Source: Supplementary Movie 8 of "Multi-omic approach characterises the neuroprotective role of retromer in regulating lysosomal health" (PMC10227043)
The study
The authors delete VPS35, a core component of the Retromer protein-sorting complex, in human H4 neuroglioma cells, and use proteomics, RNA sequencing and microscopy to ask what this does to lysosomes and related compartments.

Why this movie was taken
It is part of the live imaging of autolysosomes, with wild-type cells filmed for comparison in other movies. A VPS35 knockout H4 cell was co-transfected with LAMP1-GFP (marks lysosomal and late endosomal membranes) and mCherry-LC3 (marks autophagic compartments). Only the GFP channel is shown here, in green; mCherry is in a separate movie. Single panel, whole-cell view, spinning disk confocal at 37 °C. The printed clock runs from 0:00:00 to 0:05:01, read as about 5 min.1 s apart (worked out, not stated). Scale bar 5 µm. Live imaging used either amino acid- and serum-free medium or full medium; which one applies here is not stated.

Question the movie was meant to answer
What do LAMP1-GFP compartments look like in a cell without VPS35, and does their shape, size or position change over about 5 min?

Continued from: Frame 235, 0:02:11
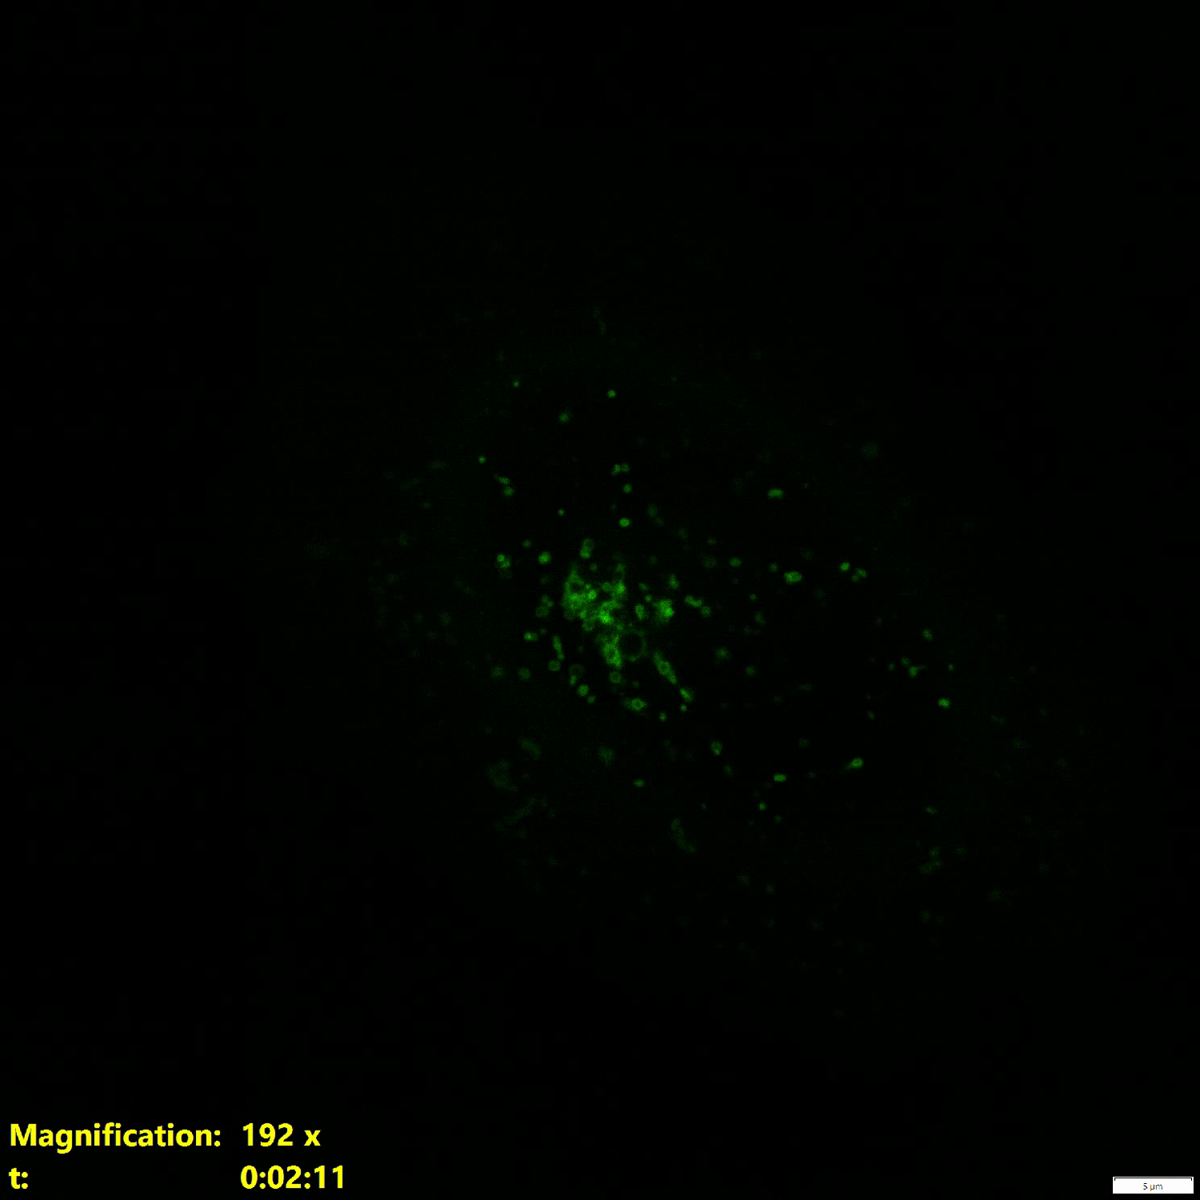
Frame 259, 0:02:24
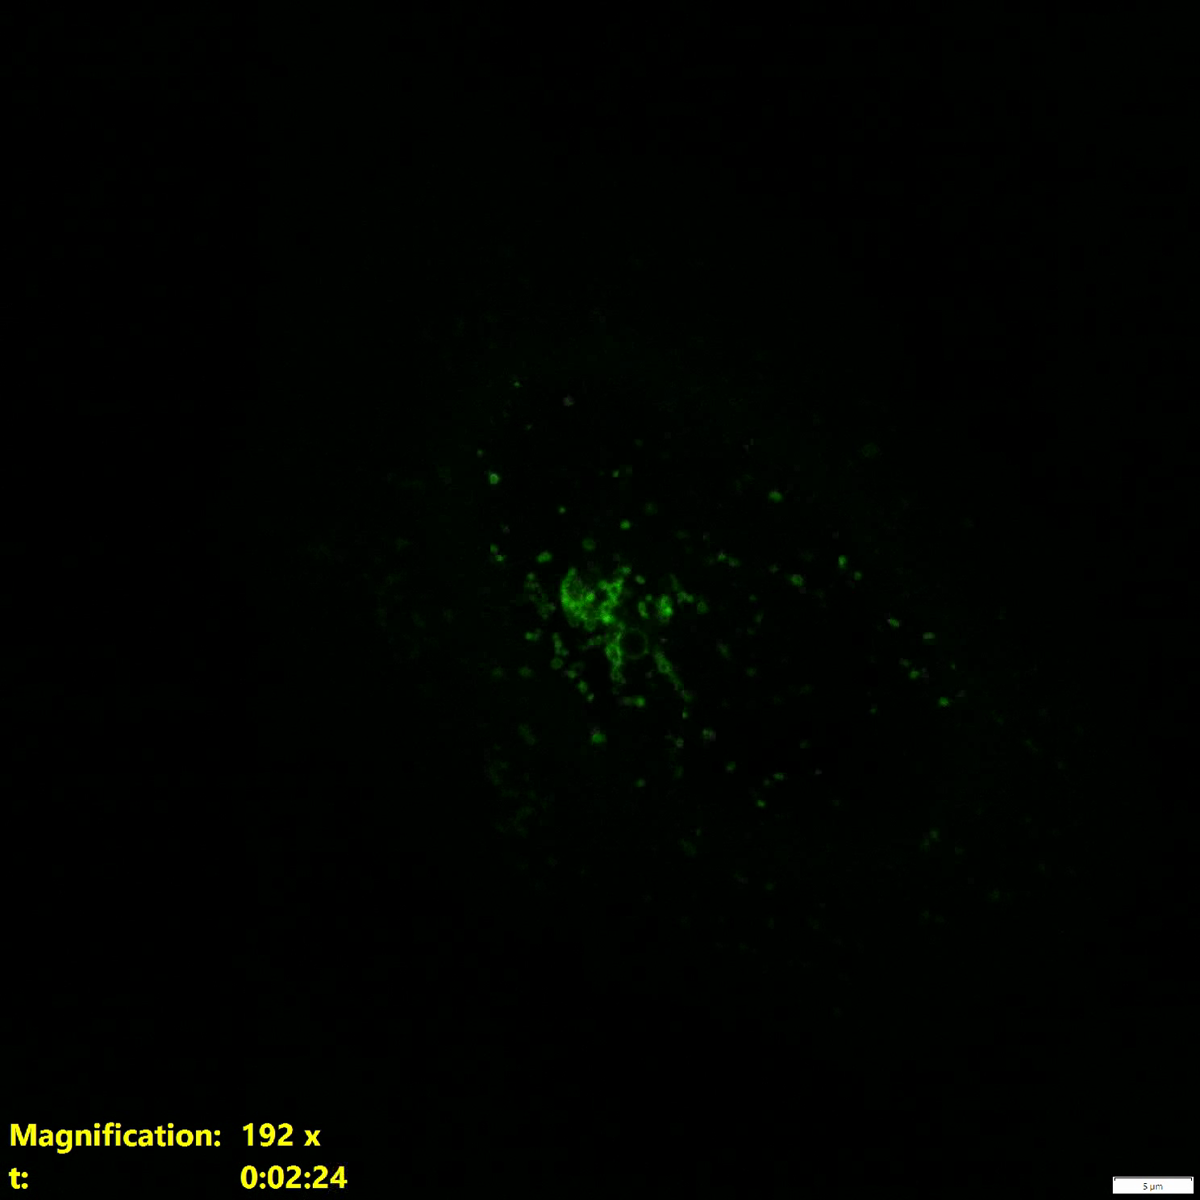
The ringed lysosome beside the vacuole regains its LAMP1 link to the terminal bulb by about 2:14 and keeps it, forming a line of roughly 3 µm that also reaches inward to lie near the vacuole's rim. The gap at 2:06 was therefore not a lasting separation; lysosomes meeting again along one microtubule fit, as does a thin connection pulled taut, slackened or briefly out of focus.

On the lower flank, the small ring loses its lumen by about 2:15, leaving a short bar that looks like two adjoining bodies. Just above it, small rings line up into a chain continuous with the core, again suggesting docked, separate lysosomes. Two compartments below the cluster drift about 1 µm inward, mostly after 2:15, probably drawn by dynein. Farther out, what is probably the tailed lysosome stretches, thins by 2:17, then is lost, more likely leaving focus than dividing.

The vacuole stays unchanged in size, and sharper core outlines support the earlier focus shift.

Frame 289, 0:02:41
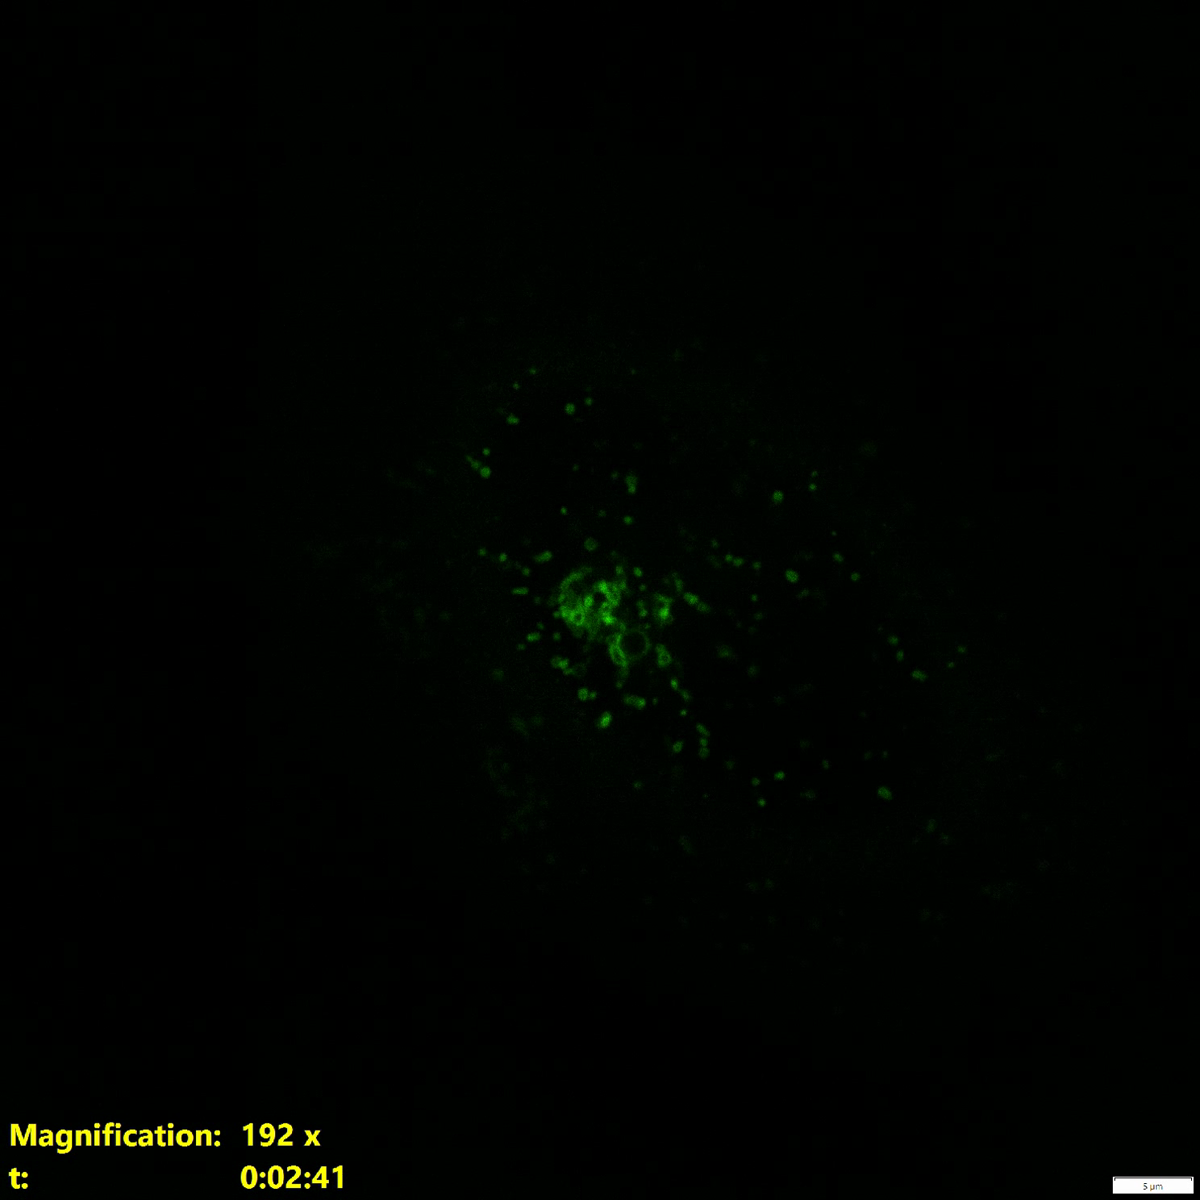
The lysosomes beside the vacuole are spreading outward in single file. The ringed lysosome keeps its place and lumen, while the line of LAMP1 membrane leading from it joins up with small bodies already lying farther out along the same path, reaching roughly 5 µm by about 2:33. It then resolves into separate puncta and rods, about 6 µm from the ring to the outermost by 2:41. A tubule stretched by kinesin and then severed would look similar, which would be lysosome re-formation. But the outer bodies were there before the line reached them, so separate lysosomes meeting and spreading along one microtubule explain more of the sequence; fission is not shown.

On the vacuole's inner side, the chain of small rings gives way after about 2:35 to one elongated ring nearly 2 µm long. Neighbours may have fused, but turning bodies or a focus change, also suggested by clearer rings in the core, could explain it. The vacuole neither grows nor moves. Below the cluster, one body moves about 1 µm inward, mostly before 2:33, then pauses.

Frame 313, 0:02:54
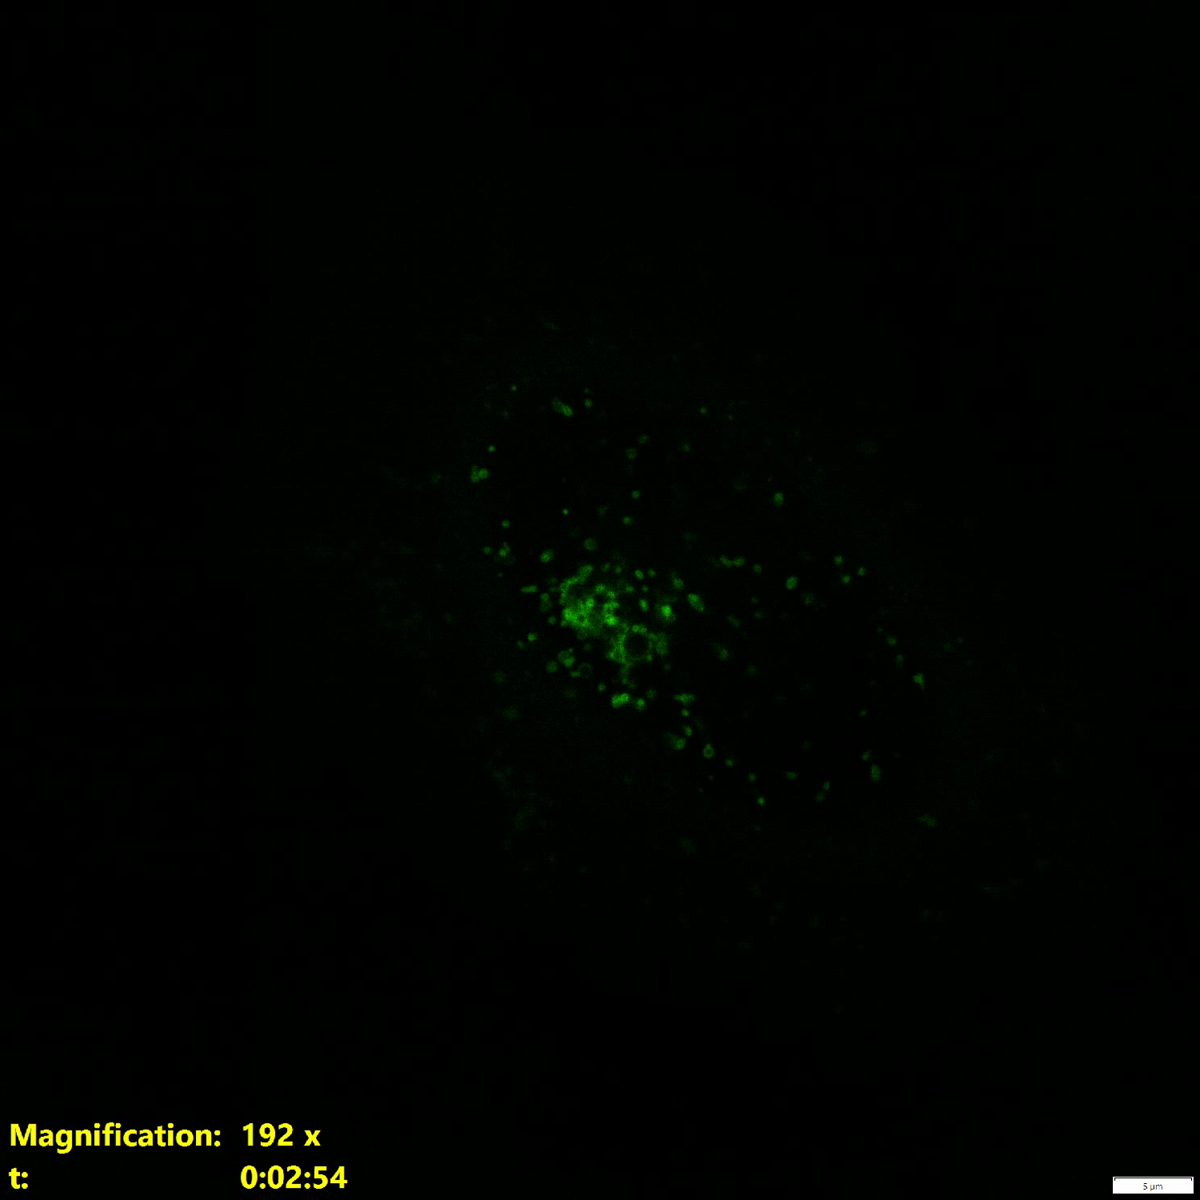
The small lysosomes around the vacuole are crowding against it, giving it a thick, uneven collar of LAMP1 membrane by about 2:52. The elongated ring on its inner side loses a clear outline within that collar, so whether it was one body or several stays open, and the ringed lysosome appears to have slid under 1 µm inward to abut the opposite rim. The vacuole keeps nearly the same size and place, so this is probably docking.

In the row leading outward, one outer body shows a dark lumen from about 2:45, a ring roughly 0.7 µm across. This favours separate vesicular lysosomes along the row, although a severed tubule could round up.

Below the cluster, the paused body resumes its inward run, covering about 1.5 µm mostly after 2:45, and stops beside a short bar of LAMP1 membrane, probably drawn by dynein. Far out, another lysosome that already bears a short extension draws out a thin tail, reaching about 2 µm near 2:48, then becomes two compact adjoining bodies by 2:54. Tubule retraction or neighbours packing together would both fit.

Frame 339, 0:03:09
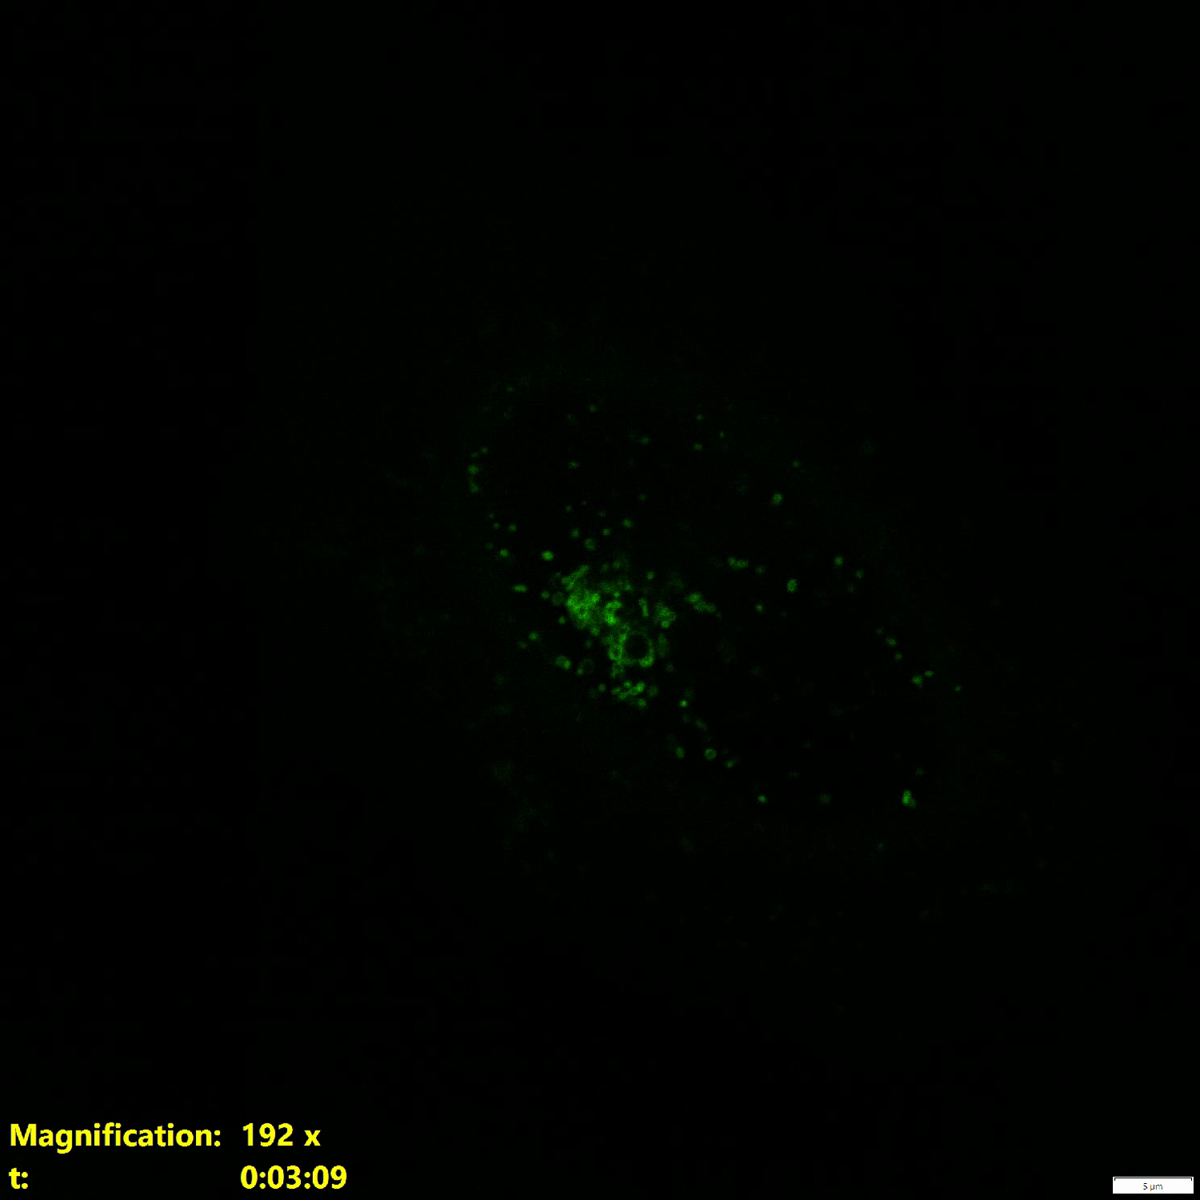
The collar around the vacuole is tightening into its outline, leaving a slightly angular ring from about 3:02. It remains near 2 µm and close to its place, but the side away from the cluster now carries about one and a half times the LAMP1 signal it had at 2:30, while the core's does not rise. Flattened neighbours may still be docked there, or brief fusion may have delivered LAMP1; LAMP1-GFP cannot tell these apart, and a focus change may contribute. A narrow ring with its own dark lumen lies along the inner side from about 2:59, so at least that neighbour stays separate.

On the lower flank, separate bodies move under 1 µm toward the vacuole and stack into slanted rods, mostly between 2:57 and 3:02, probably through short motor pulls and retethering. The outer ringed lysosome near 0.7 µm loses its lumen from view around 3:00 and shows it again by 3:06 in nearly the same place, supporting a stable vesicle.

Far out, the adjoining pair separates by about 3:02 to roughly 1 µm between centres: neighbours parting, or late fission. Across the nucleus-sized dark area, a hollow lysosome moves inward and is lost after 3:03. A bright body about 5 µm farther out is a different lysosome: a faint body was already there, and it shifts and brightens from about 3:01 while the hollow one is still in view.

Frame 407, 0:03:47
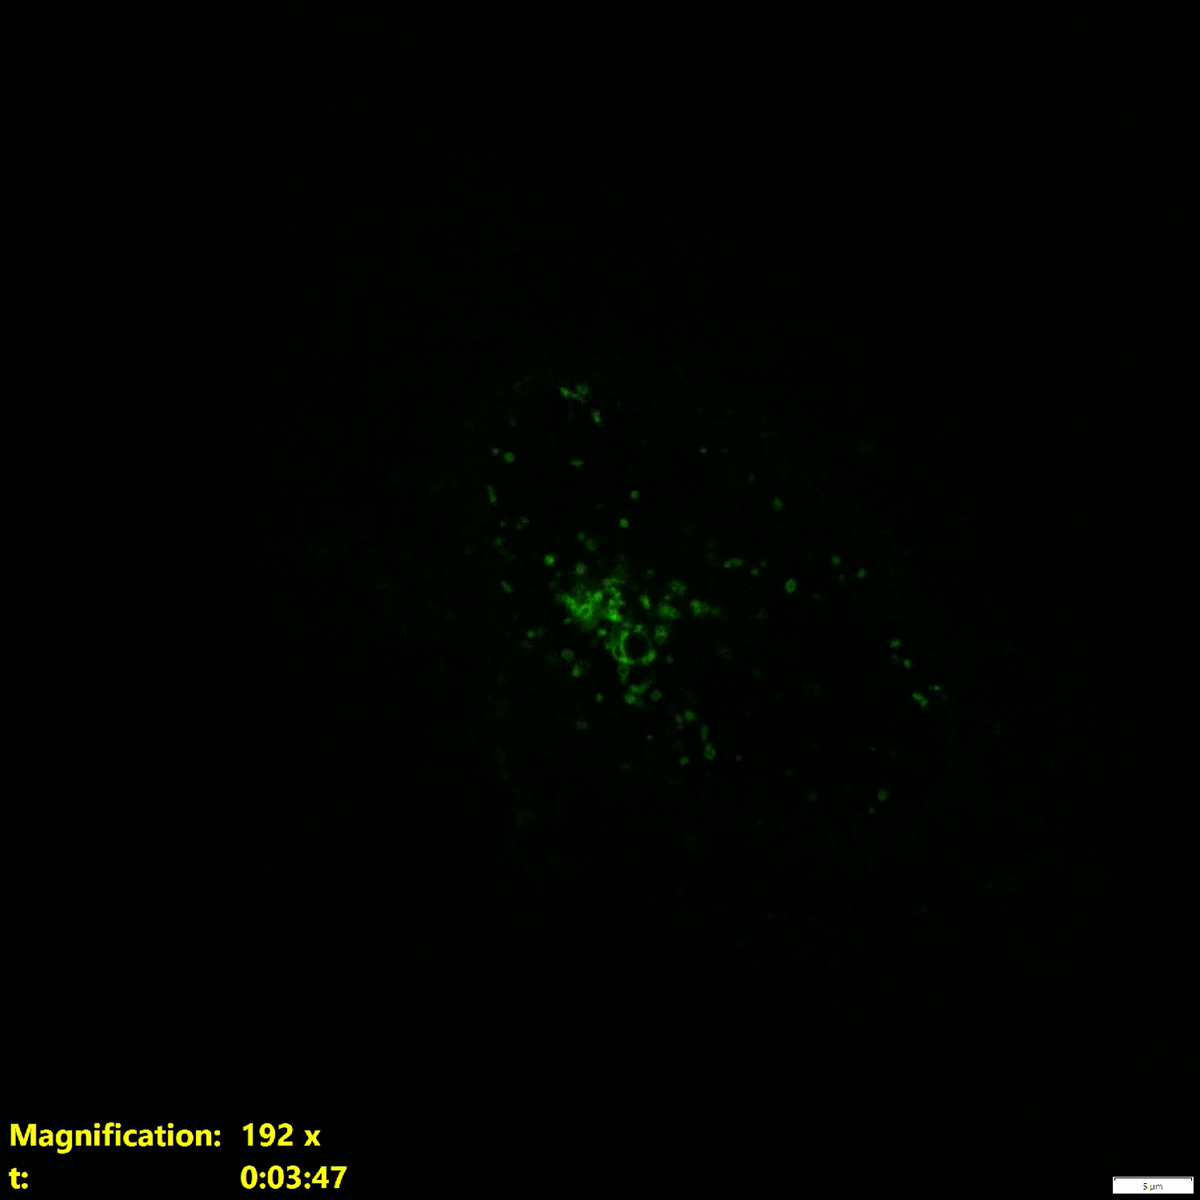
The small lysosomes packed around the vacuole now resolve as separate rings against its rim, while the vacuole stays near 2 µm and close to its place. By 3:47 a narrow ring lies along its inner side and a smaller one beneath, each with its own dark lumen, so docking without full fusion is the best reading for these two. Along the rest of the rim, however, LAMP1 forms a brighter and nearly continuous band from about 3:31, with a bead on the lower margin. The signal on the side away from the cluster stays about one and a half times its level before the collar formed. Docked bodies flattened against the vacuole would give this; so would LAMP1 delivered into its membrane, and sharper focus probably helps.

The slanted rods on the lower flank gather into a compact bar by about 3:28, then loosen into a curved group, again like tethered neighbours rearranging. The outer ringed lysosome barely moves, but by 3:41 other bodies line up on its inward side, suggesting a shared microtubule.

The lysosome pair across the dark area shifts roughly 1.5 µm inward, mostly between 3:15 and 3:22, then halts and later loses one member, fitting a short dynein run. In the opposite periphery, a bright ringed body appears by 3:22, probably entering focus. A rod nearly 2 µm long lies there from about 3:37 and is part of an irregular group by 3:47; tubulation is possible, but identity across these changes is uncertain.

